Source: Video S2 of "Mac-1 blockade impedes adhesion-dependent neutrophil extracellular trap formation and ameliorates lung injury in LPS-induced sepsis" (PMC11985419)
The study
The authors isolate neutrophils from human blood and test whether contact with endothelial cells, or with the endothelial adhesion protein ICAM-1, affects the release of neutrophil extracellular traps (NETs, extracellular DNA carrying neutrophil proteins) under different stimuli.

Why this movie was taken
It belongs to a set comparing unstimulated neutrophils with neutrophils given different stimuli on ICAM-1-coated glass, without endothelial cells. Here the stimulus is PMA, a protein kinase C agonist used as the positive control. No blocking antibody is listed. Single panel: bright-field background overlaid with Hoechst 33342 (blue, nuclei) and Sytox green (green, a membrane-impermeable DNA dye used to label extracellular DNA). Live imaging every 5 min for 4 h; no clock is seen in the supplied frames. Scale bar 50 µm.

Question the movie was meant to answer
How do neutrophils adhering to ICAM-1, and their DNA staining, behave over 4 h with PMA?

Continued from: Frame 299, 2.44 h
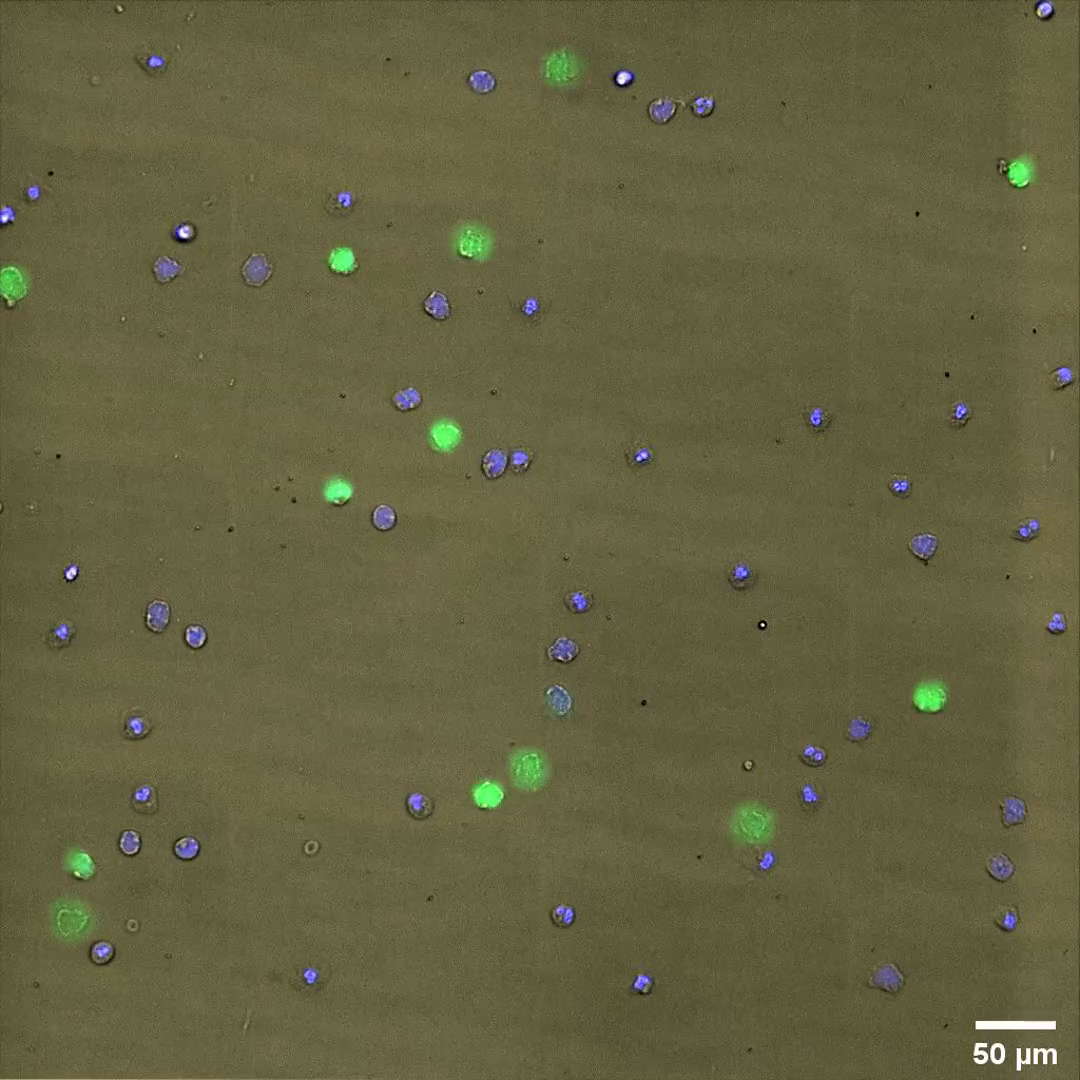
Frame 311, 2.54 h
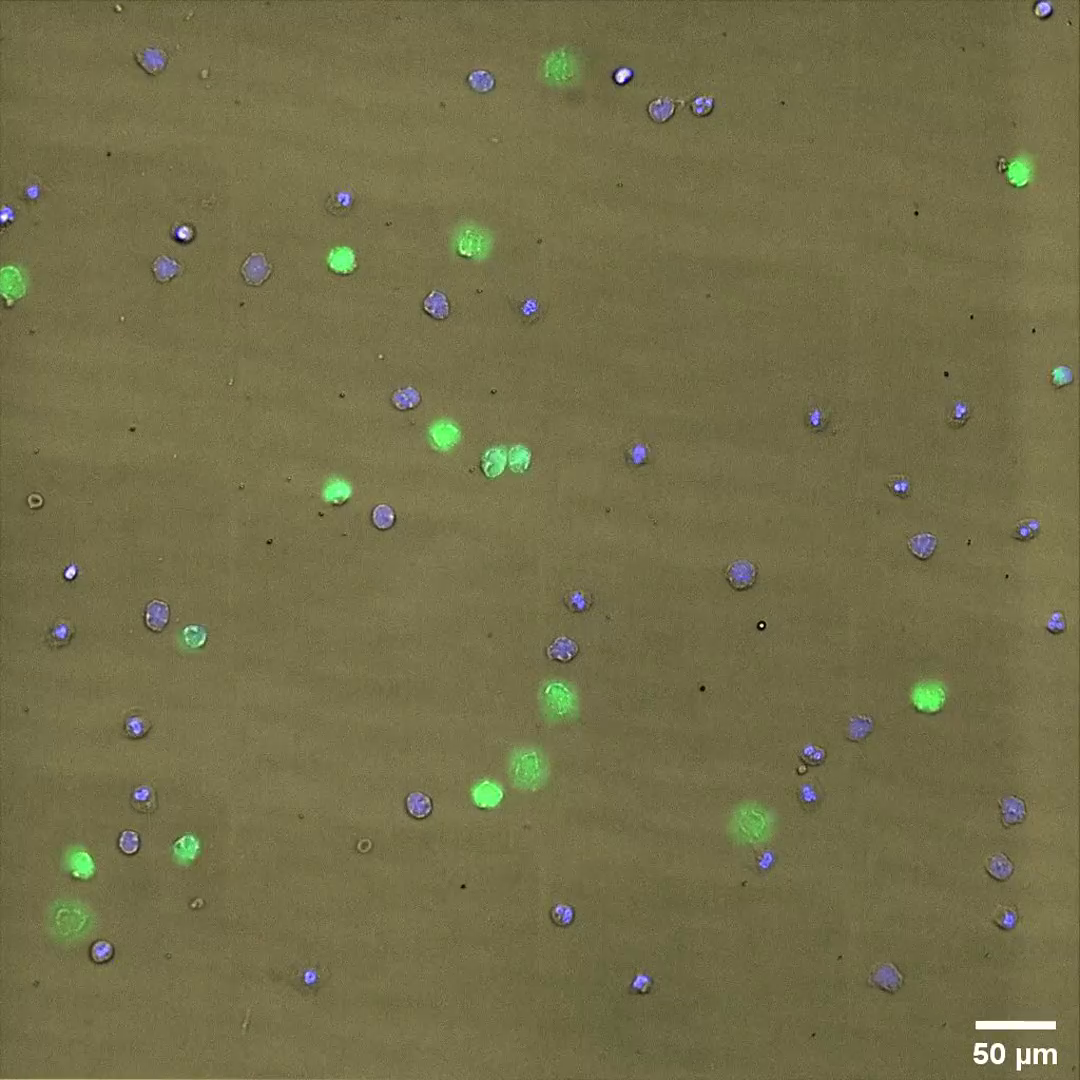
Membrane failure is still accelerating: five more neutrophils have admitted Sytox by 2.54 h, bringing the total to about nineteen of fifty. The leaking cell near the centre is at full staining by 2.45 h, with a fuzzy cloud about 25 µm across. A partial breach can therefore become NET-like spread within about one sampling interval, after which the cloud barely grows.

All five new cells first stain in the same frame. Two of them touch: one was already swollen, whereas its partner still showed lobes at 2.44 h and became diffuse shortly before staining. Contact, or proteases and oxidants from one cell, might have hastened the other, but one pair among several scattered ruptures could be coincidence. Sytox in the new cells is patchy and mostly within their outlines, fitting early leakage.

Three more nuclei clearly become diffuse while excluding Sytox: one near the upper left, one right of centre and one below centre. In lobed cells right of the pair and toward the right edge, the lobes have instead drawn into smaller, brighter bodies, perhaps because the cytoskeleton or cell body is contracting. Long-swollen cells elsewhere remain sealed, so timing still differs between cells.

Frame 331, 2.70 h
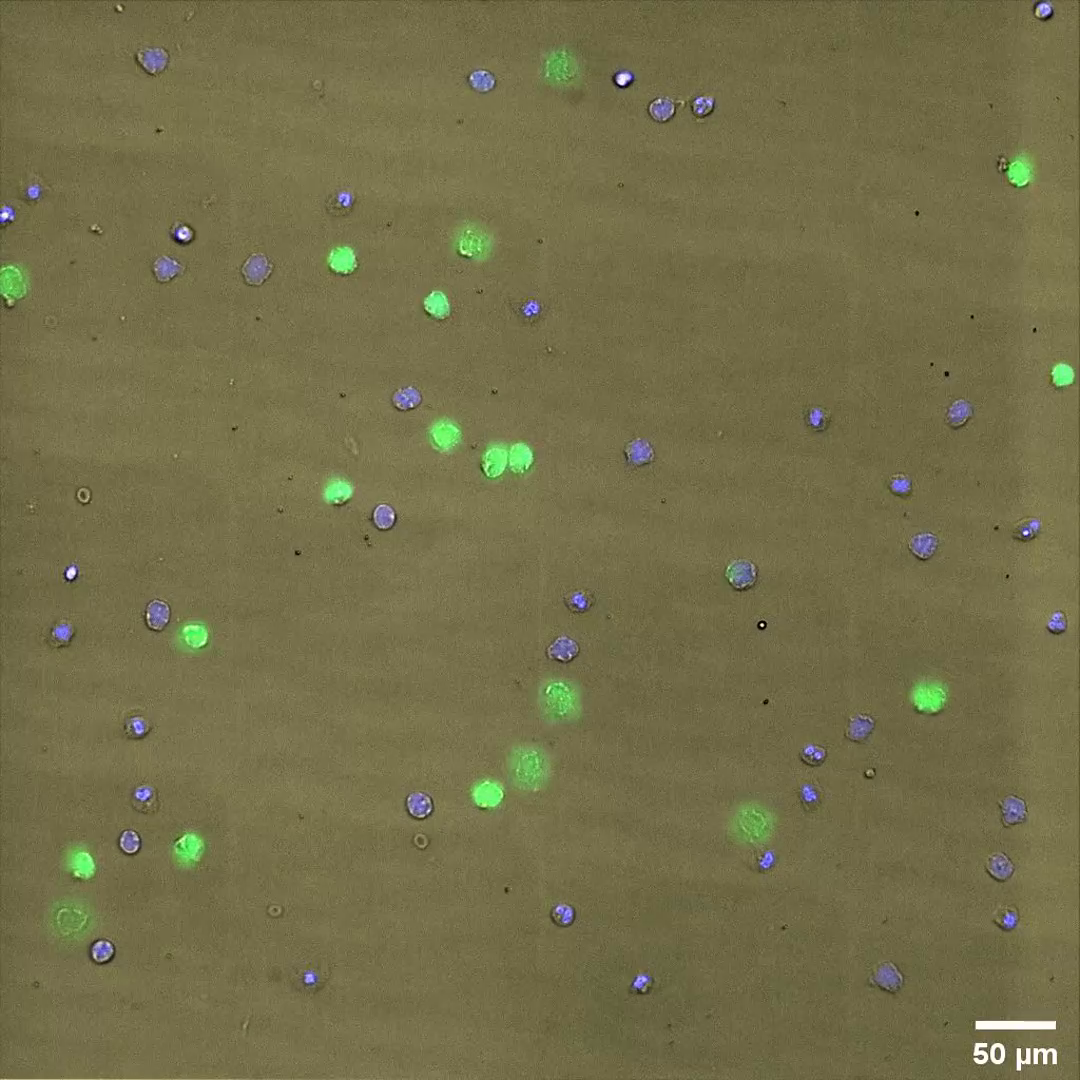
Membrane breaches are widening quickly, but few new ones open: only two more neutrophils admit Sytox, making about twenty-one of fifty, so rupture no longer accelerates over this short interval. The five cells that were leaking at 2.54 h, including the touching pair, stain more fully by 2.62 h, yet their DNA stays close to cell outlines instead of forming broad clouds. A swollen cell above the pair first stains along its upper side at 2.62 h and throughout by 2.70 h, as expected if dye enters through a local breach before reaching all the chromatin. Right of centre, another swollen cell begins staining on one side at 2.70 h.

Two lobed nuclei clearly become diffuse, one right of the pair and one toward the right edge, so decondensation continues. Both had first contracted into small, bright lobes, so a short tightening of the nucleus can precede its swelling. Swollen cells near the pair remain sealed, which weakens the idea that rupture spreads between neighbours. Changes arrive in steps of about five minutes, so the earlier same-frame ruptures need not have been simultaneous.

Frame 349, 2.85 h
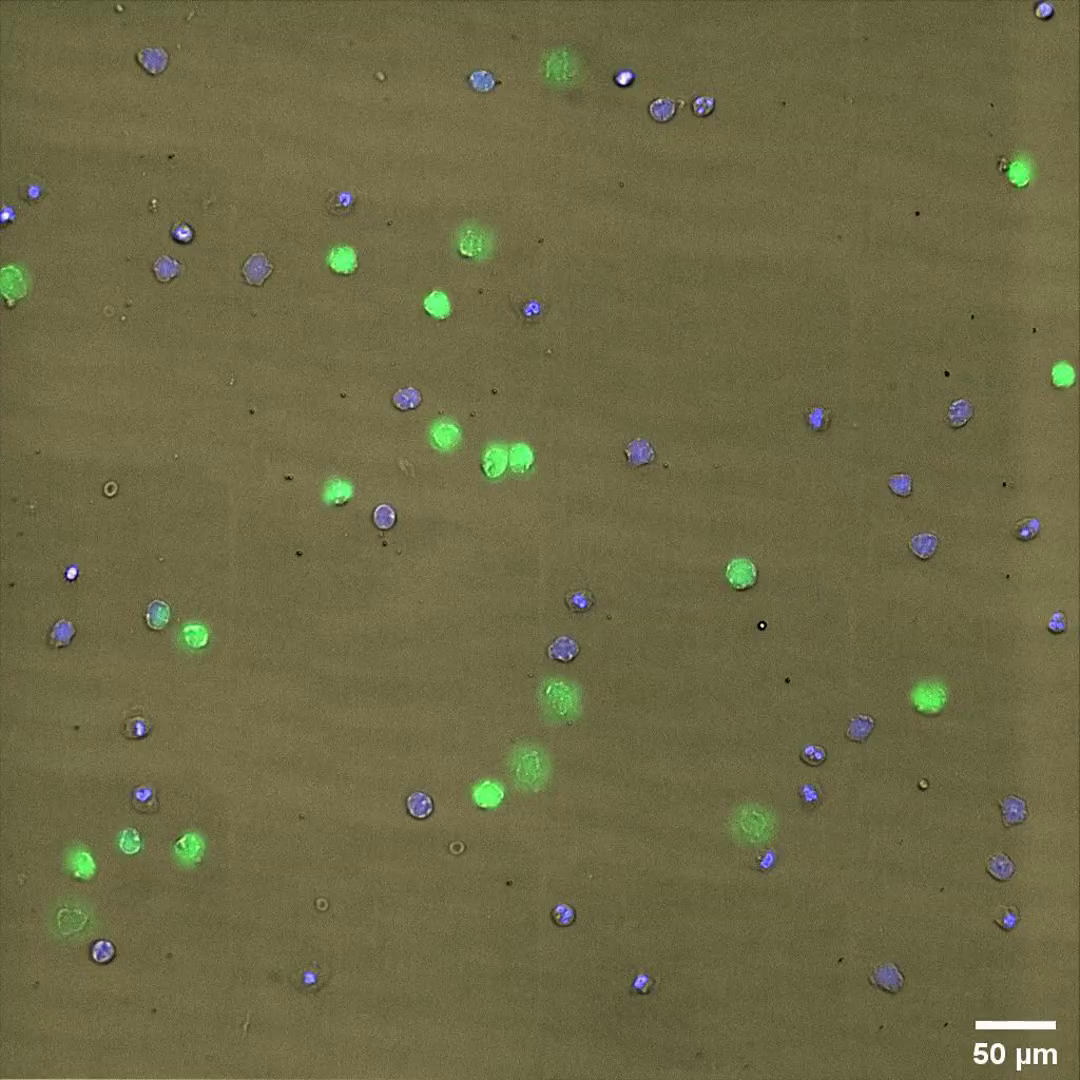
Swollen neutrophils keep losing their membrane barrier at a modest pace: about three more are clearly Sytox-positive, bringing the total to about twenty-four of fifty. Right of centre, the cell that leaked on one side stays half-stained through 2.77 h, then stains throughout by 2.80 h within its own outline. This again fits dye entering through a local breach before it reaches all the chromatin. Two of the new cells, on the left, stain partially, so their breaches are probably still small. The third, near the upper edge, has been gaining a faint, even stain since about 2.6 h while its Hoechst persists; it seems to leak slowly instead of breaking open.

The two on the left lie near ruptured cells, but those neighbours broke well earlier, and a lobed neutrophil beside the lower-right DNA cloud stays condensed and Sytox-negative. Extracellular DNA nearby is therefore not enough to trigger release.

Two more nuclei, one near the left edge and one toward the right, lose their lobes and become diffuse. Established NET-like clouds do not spread further, so their expansion seems finished.

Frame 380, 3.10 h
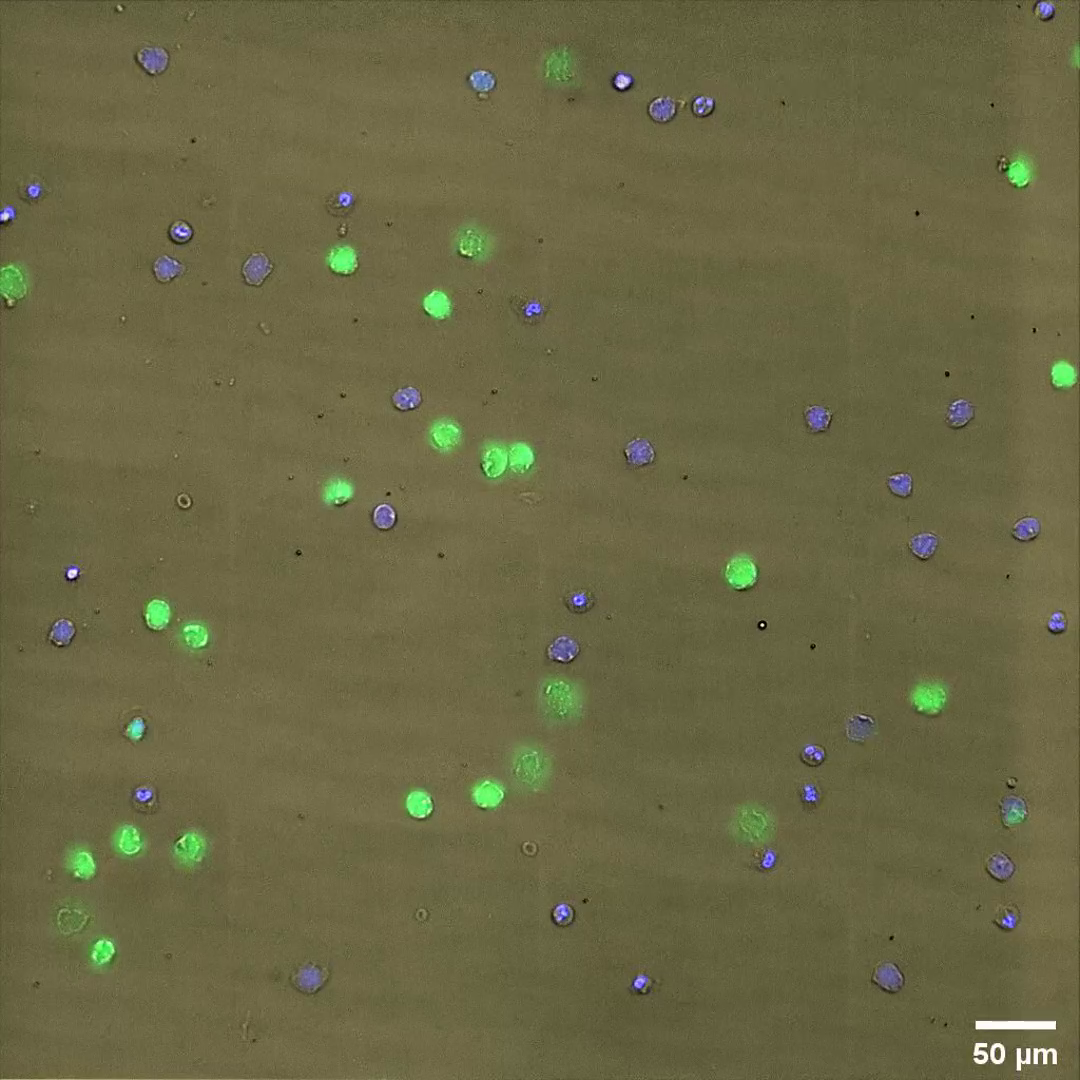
Neutrophils continue to rupture at a modest pace: four more admit Sytox, and a faint DNA cloud now reaches in at the upper right edge from a cell outside the view, bringing the total to about twenty-nine. Two swollen, rounded cells, one at the lower left and one left of the central clouds, stain partially at 2.89 h and strongly by about 3.0 h, within their own outlines. The two leaking left-hand cells stain fully by 2.89 h, yet the one near the upper edge stays weakly stained throughout, so breaches do not all widen quickly. A swollen cell near the right edge now leaks on one side.

The fourth cell breaks the pattern: at the left, a neutrophil admits Sytox at 3.06 h while its nucleus is still small and compact. Its membrane probably failed without chromatin decondensation, closer to necrotic lysis than NET release, so Sytox alone does not identify NETosis.

Three more nuclei become diffuse, including a bottom-left one that loosens over about 5 to 10 minutes. Another swollen cell, toward the lower right, abruptly loses Hoechst without clear Sytox, perhaps as it begins to open.

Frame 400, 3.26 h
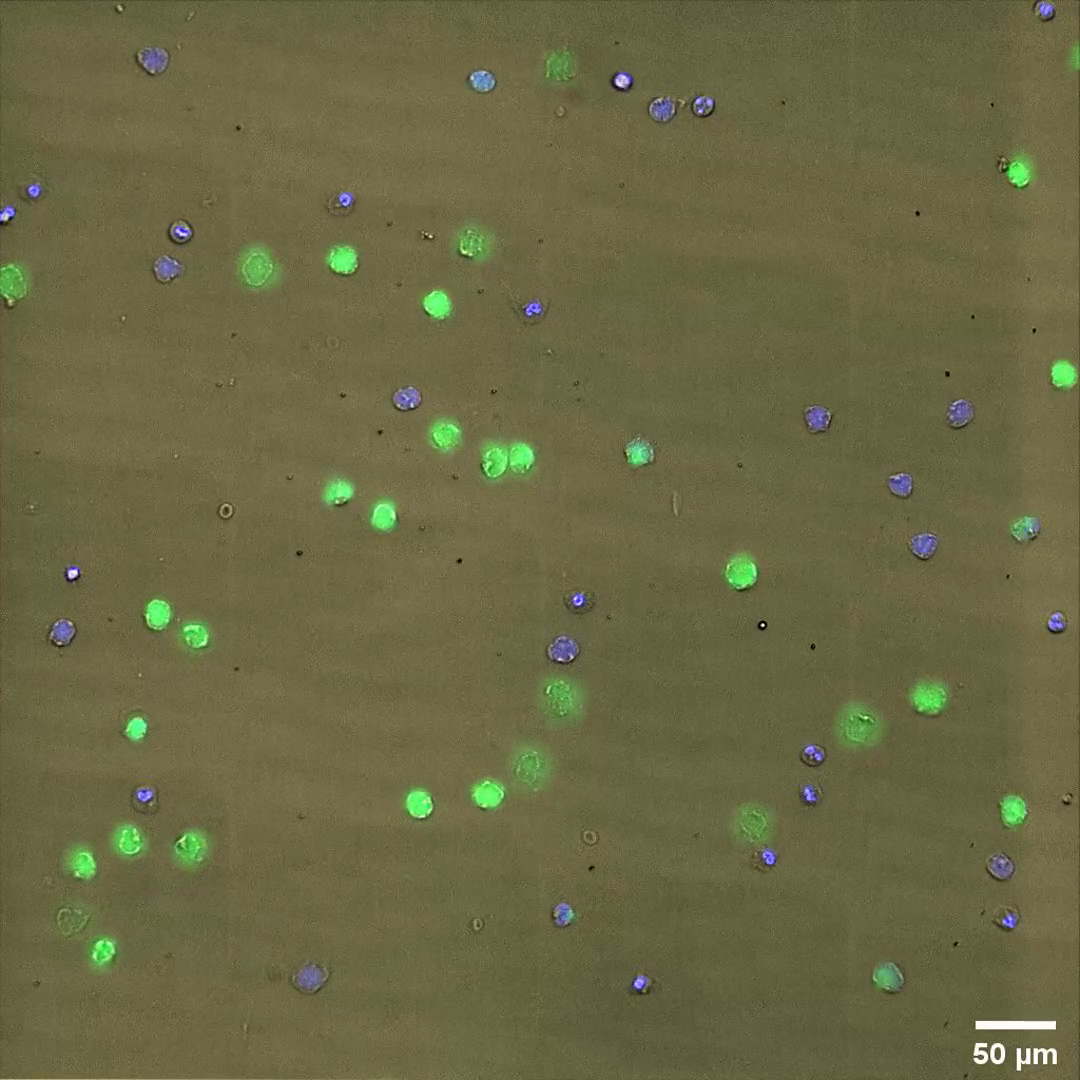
Membrane failure has quickened again: about seven more neutrophils admit Sytox, four by 3.12 h and three by 3.21 h, while only one other nucleus clearly loses its lobes. Rupture is now draining the pool of swollen cells faster than decondensation refills it. A recount gives about 36 Sytox-positive of roughly 65 neutrophils, so the earlier denominator of fifty was too low.

The lower-right cell that had lost Hoechst becomes a Sytox cloud about 30 µm across by 3.12 h, supporting the idea that it was opening. A swollen upper-left cell first stains faintly within its outline, then forms a similar cloud by 3.21 h, so breach can precede NET-like spread by several minutes. Others fill but stay compact, or stain on one side only. Below centre, a cell that was lobed at 3.10 h merges its lobes into one rounded nucleus by 3.12 h and gains a small peripheral Sytox patch in the next exposure, so swelling and leakage follow within about five minutes.

The compact-nucleus cell at the left now stains strongly without expanding, fitting lysis without full decondensation. About a dozen swollen cells remain sealed, and the other unstained cells keep condensed nuclei.

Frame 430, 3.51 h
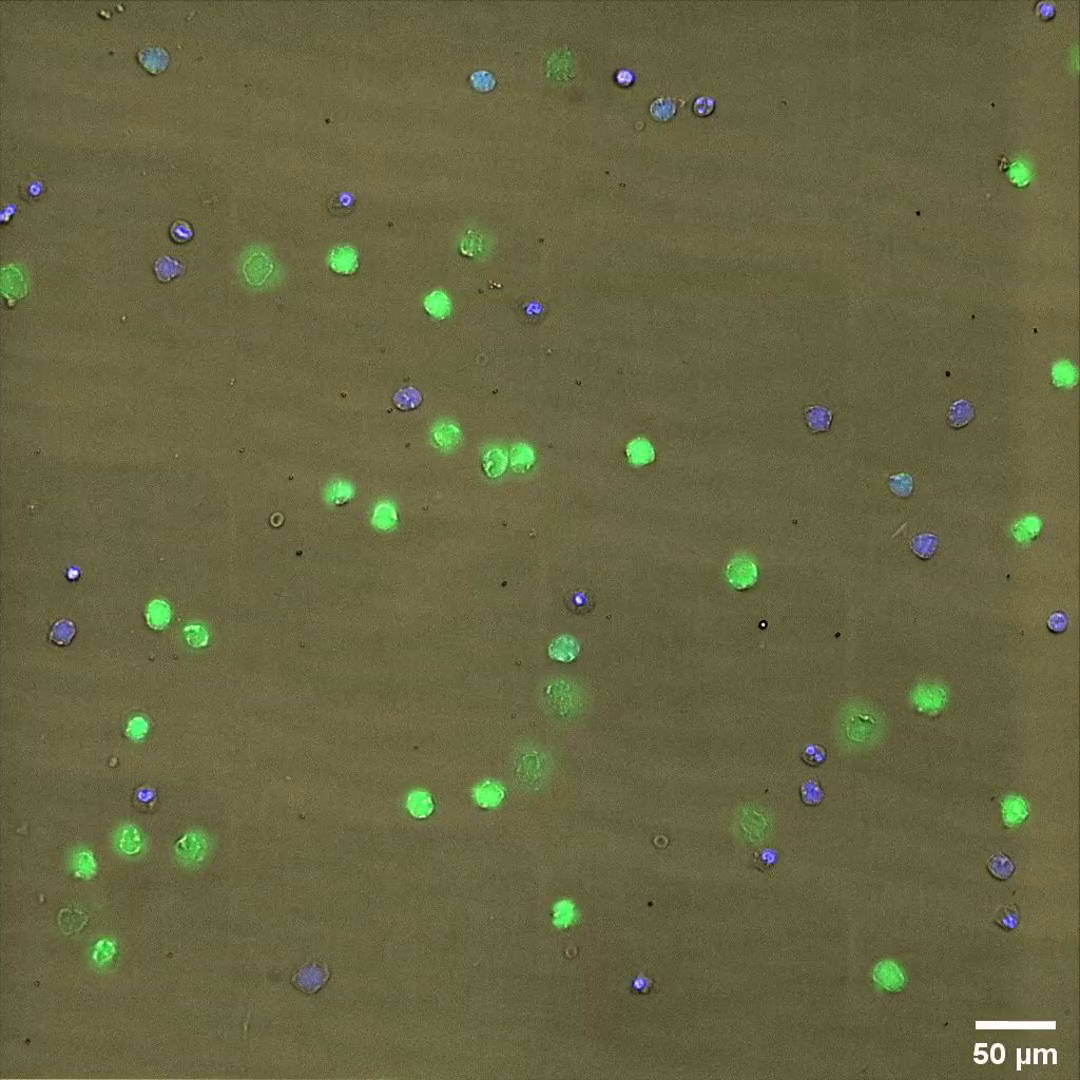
Neutrophils continue to rupture as the pool of swollen, sealed cells shrinks: four more admit Sytox by 3.47 h, bringing the total to about 40 of 65. Two lie near the upper edge, one toward the right and one below centre. All were already swollen, and Hoechst persists in them, so their breaches are probably still small.

Cells that were already leaking finish filling. The one with the peripheral patch stains widely by 3.30 h and fully by 3.39 h, confirming a local leak; the half-stained cell near the right edge fills by 3.30 h. None forms a broad cloud, so membrane failure does not by itself spread the chromatin. The older weakly stained cell near the upper edge brightens only slowly and evenly, as expected of a small, lasting leak.

Decondensation has slowed but not ended: one lobed nucleus at the lower right becomes diffuse by 3.39 h, while the neutrophil beside it stays lobed, and one at the right edge merges its lobes by 3.44 h. About ten swollen cells remain sealed and some sixteen keep condensed nuclei, perhaps because they respond more weakly to PMA. Near the centre, though, one such nucleus shrinks from a ring into a bright ball, so these cells are not all idle.

